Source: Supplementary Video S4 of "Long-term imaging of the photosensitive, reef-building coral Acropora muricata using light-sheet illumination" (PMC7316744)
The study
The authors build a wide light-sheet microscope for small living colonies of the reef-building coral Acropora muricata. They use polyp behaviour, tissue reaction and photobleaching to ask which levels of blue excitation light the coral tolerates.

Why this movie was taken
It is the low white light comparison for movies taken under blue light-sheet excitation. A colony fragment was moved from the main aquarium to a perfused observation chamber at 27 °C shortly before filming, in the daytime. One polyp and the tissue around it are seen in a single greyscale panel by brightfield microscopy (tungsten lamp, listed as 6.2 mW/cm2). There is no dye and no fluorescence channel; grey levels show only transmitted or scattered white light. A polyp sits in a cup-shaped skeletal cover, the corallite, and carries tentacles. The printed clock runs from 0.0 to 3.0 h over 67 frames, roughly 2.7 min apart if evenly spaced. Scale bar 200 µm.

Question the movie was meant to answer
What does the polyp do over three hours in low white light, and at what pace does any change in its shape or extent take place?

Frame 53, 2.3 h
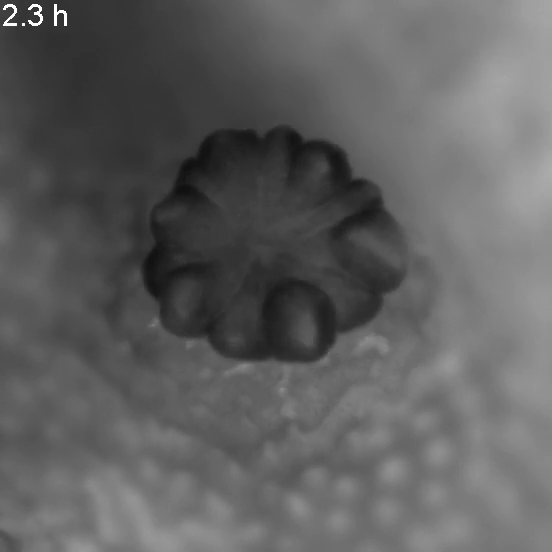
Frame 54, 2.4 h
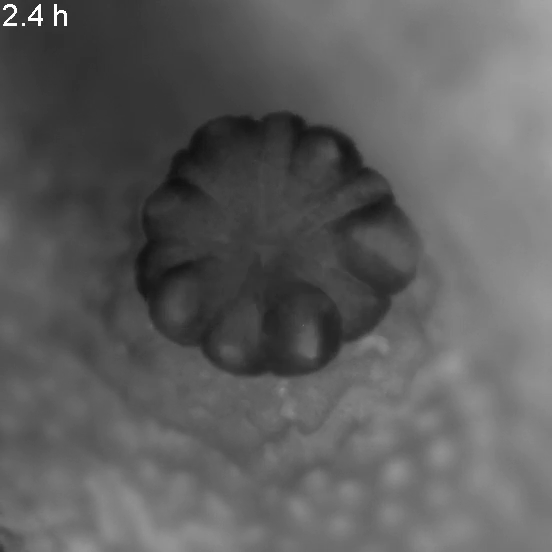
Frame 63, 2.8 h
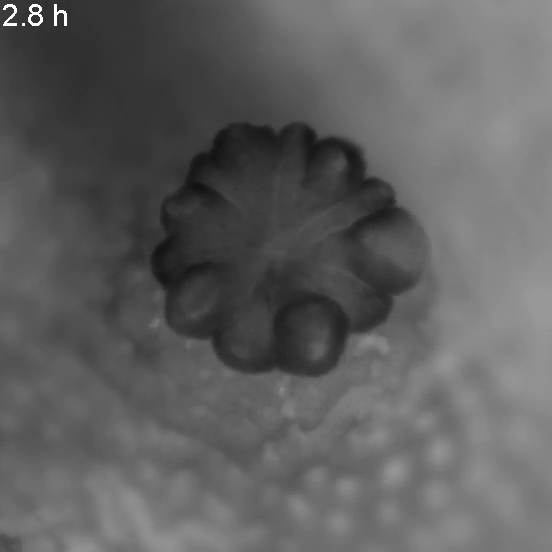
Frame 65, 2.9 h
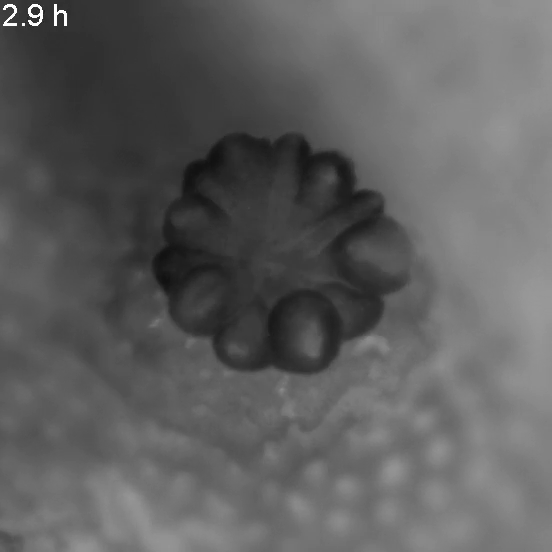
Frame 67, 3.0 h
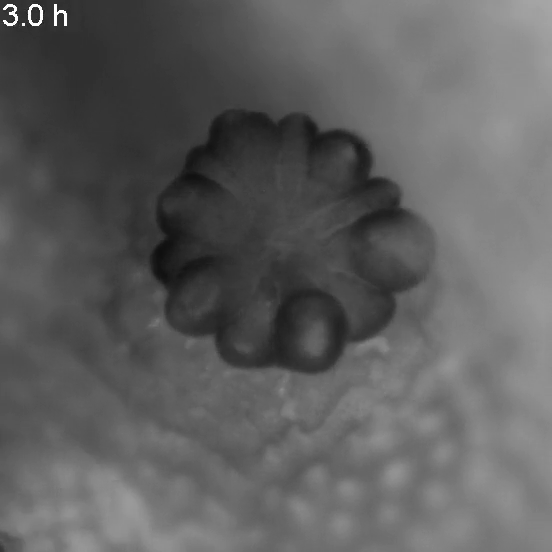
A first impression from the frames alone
A lip-like streak appears at the probable mouth in the step after maximum inflation, as the polyp starts to shrink. Seen: the disc centre shows no bright streak at the 2.4 h maximum. One frame later a short, bright, slightly curved streak lies there and the crown is already smaller. It is strongest near 2.5 h, diffuse at 2.6 h and faint by 2.8 h. Known: the mouth is the main route for water into and out of an anthozoan gut cavity, and it can be opened or sealed. Inference: the polyp may have overfilled and everted or parted its lips to vent fluid. That would fit the slow loss and slow refill of this cycle, against the 1.9 h pulse, which recovered in one interval and so probably kept its fluid. The notes describe the streak but do not link its onset to the inflation peak. This is one event, and a fold of the shrinking disc catching light could look the same.

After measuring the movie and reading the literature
Coral mouth glint does not track polyp shrinking
A thin bright line lights up at the probable mouth of one coral polyp just after its fullest swelling, but a duller bar lies there before and after and its brightness does not follow shrinking, so the movie gives no evidence that the polyp vents water.

Does this coral polyp open its mouth to let out water after overfilling? Flow cannot be measured in this movie, so venting can be judged only by whether the streak goes with loss of size. It does not.

The streak itself is real, in one polyp and one event. It lies where the radial lines of the disc meet, and in 6 of 15 frames (55-58, 60, 62) its contrast, 10-19 grey levels, exceeds any bar at the disc centre in frames 19-54 (6.0 ± 0.9, maximum 9.3). Skeleton focus and background are steady. Crown area peaks in frame 54, so the timing of onset is right.

The structure is not new, however. A dull bar lies there in frames 53-54 and again in 61-67. Only its brightness changes, and not smoothly: frame 59 is blurred, 60 is the brightest, 61 is nearly dark, 62 is lit again.

In favour of venting, the streak follows the largest area reached, and both small falls that follow (frames 55 and 56) carry it. Against it, 6 of 8 falls above 4% have no streak, including the 23% contraction at frame 43, and 11 of 12 new size maxima are not followed by one. Area recovers between frames 57 and 60 while the streak is brightest. Contrast is unrelated to area change over one, two or three frames (p 0.23-0.78). With 15 frames, a weak or threshold effect remains possible.

No other opened movie (0 of 5) shows the disc centre in white light. S5, under strong blue light, shows a probable mouth as a dark hole in 22 of 24 frames between 75 and 98, about 35 min, in a mostly expanded polyp. That speaks against opening meaning steady deflation. But contractions occur at frames 89 and 99 while it is open, and it is narrower after 99, so S5 does not separate the two.

The best reading is a mouth lip or fold that turns or rises and reflects the lamp (about 65%). All 6 bright frames have the lip near the crown's mid-height, but so do several dull ones, and the correlation is not significant (p = 0.19). Trends with disc brightness and sharpness (p = 0.07, 0.08) fit an optical effect without proving one. A real change of lip shape stays open.

The source paper plots only mean expansion each half hour; its supplementary figures add nothing on the mouth. It shows similar bright lips in a still of another coral. Ventilation by polyp contraction has been suggested elsewhere. What is left as new is one glint's time course.

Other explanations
1. Mouth opened to vent an overfilled cavity (the reader), about 10%. For: the streak begins right after the largest area in the movie, reached by a rise of about 30% in two frames; the two falls that follow (frames 55 and 56, -4.2% and -5.0%) both carry it. Against: 6 of 8 falls above 4% after frame 18 have no streak (frames 30, 37, 43, 46, 48, 65; up to -23.1%), and 11 of 12 new size maxima are not followed by one. Contrast is unrelated to area change into or out of the frame (rho -0.20, p = 0.50; -0.13, p = 0.67), over 2 or 3 frames either way (p 0.23-0.78) or by the second area measure (p = 0.75). With 15 frames a weak or threshold effect is not excluded.
S5 is mixed. Against venting: the hole is open in 22 of 24 frames (about 35 min) of a mostly expanded polyp. For some link: contractions occur at 89 and 99 while it is open, and after 99 the hole is narrower.
2. Lips everted or parted for another reason (mucus, waste, exchange), about 15%. Against: no clear gap or ejected matter seen.
3. Focus, blur or compression alone, about 10%. For: the sharpness trend above and frame 59. Against: frames 53-54, 61 and 63-64 have usual sharpness (0.30-0.34) but no streak.

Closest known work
Nearest: PMC7316744 (the source; passages and Figs 3, 6 opened), a dark-field still with bright mouth lips of Astrangia: same look, different species, no time course. Left as new: only the time course of one such glint in one Acropora polyp. PMC11460067 (passages opened): oxygen in the coral gut cavity fluctuates in the dark, and the authors suggest tissue contraction and expansion ventilate it; no mouth state against polyp size in the passages read. PMC13089338 (passages opened): artificially inflated Nematostella polyps release dye through an aboral valve, larvae through the mouth; tests pressure release, which this movie cannot. PMC13319206 (passages opened): black coral cilia carry particles to the mouth and occasionally eject them. PMC13488293 (passages opened): microsensor profiles through the mouth; oxygen can drop abruptly in constant light. PMC7287070 (passages opened): GLWamide peptides contract isolated mouth and tentacles of Euphyllia. No paper found plots mouth state against polyp size in Acropora; only open papers were searched.

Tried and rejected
Thresholded area over the whole frame is contaminated by background shadow; an edge-following contour was used, with small errors at the right tentacle in frames 54 and 67, and checked with a restricted threshold. Automatic scoring of the S5 hole often locked onto shadowed tentacles, so S5 was counted by eye. Tilt as the sole cause is not established. Lip positions in frames 53-67 were seeded by eye and refined by script, so they are not blind.

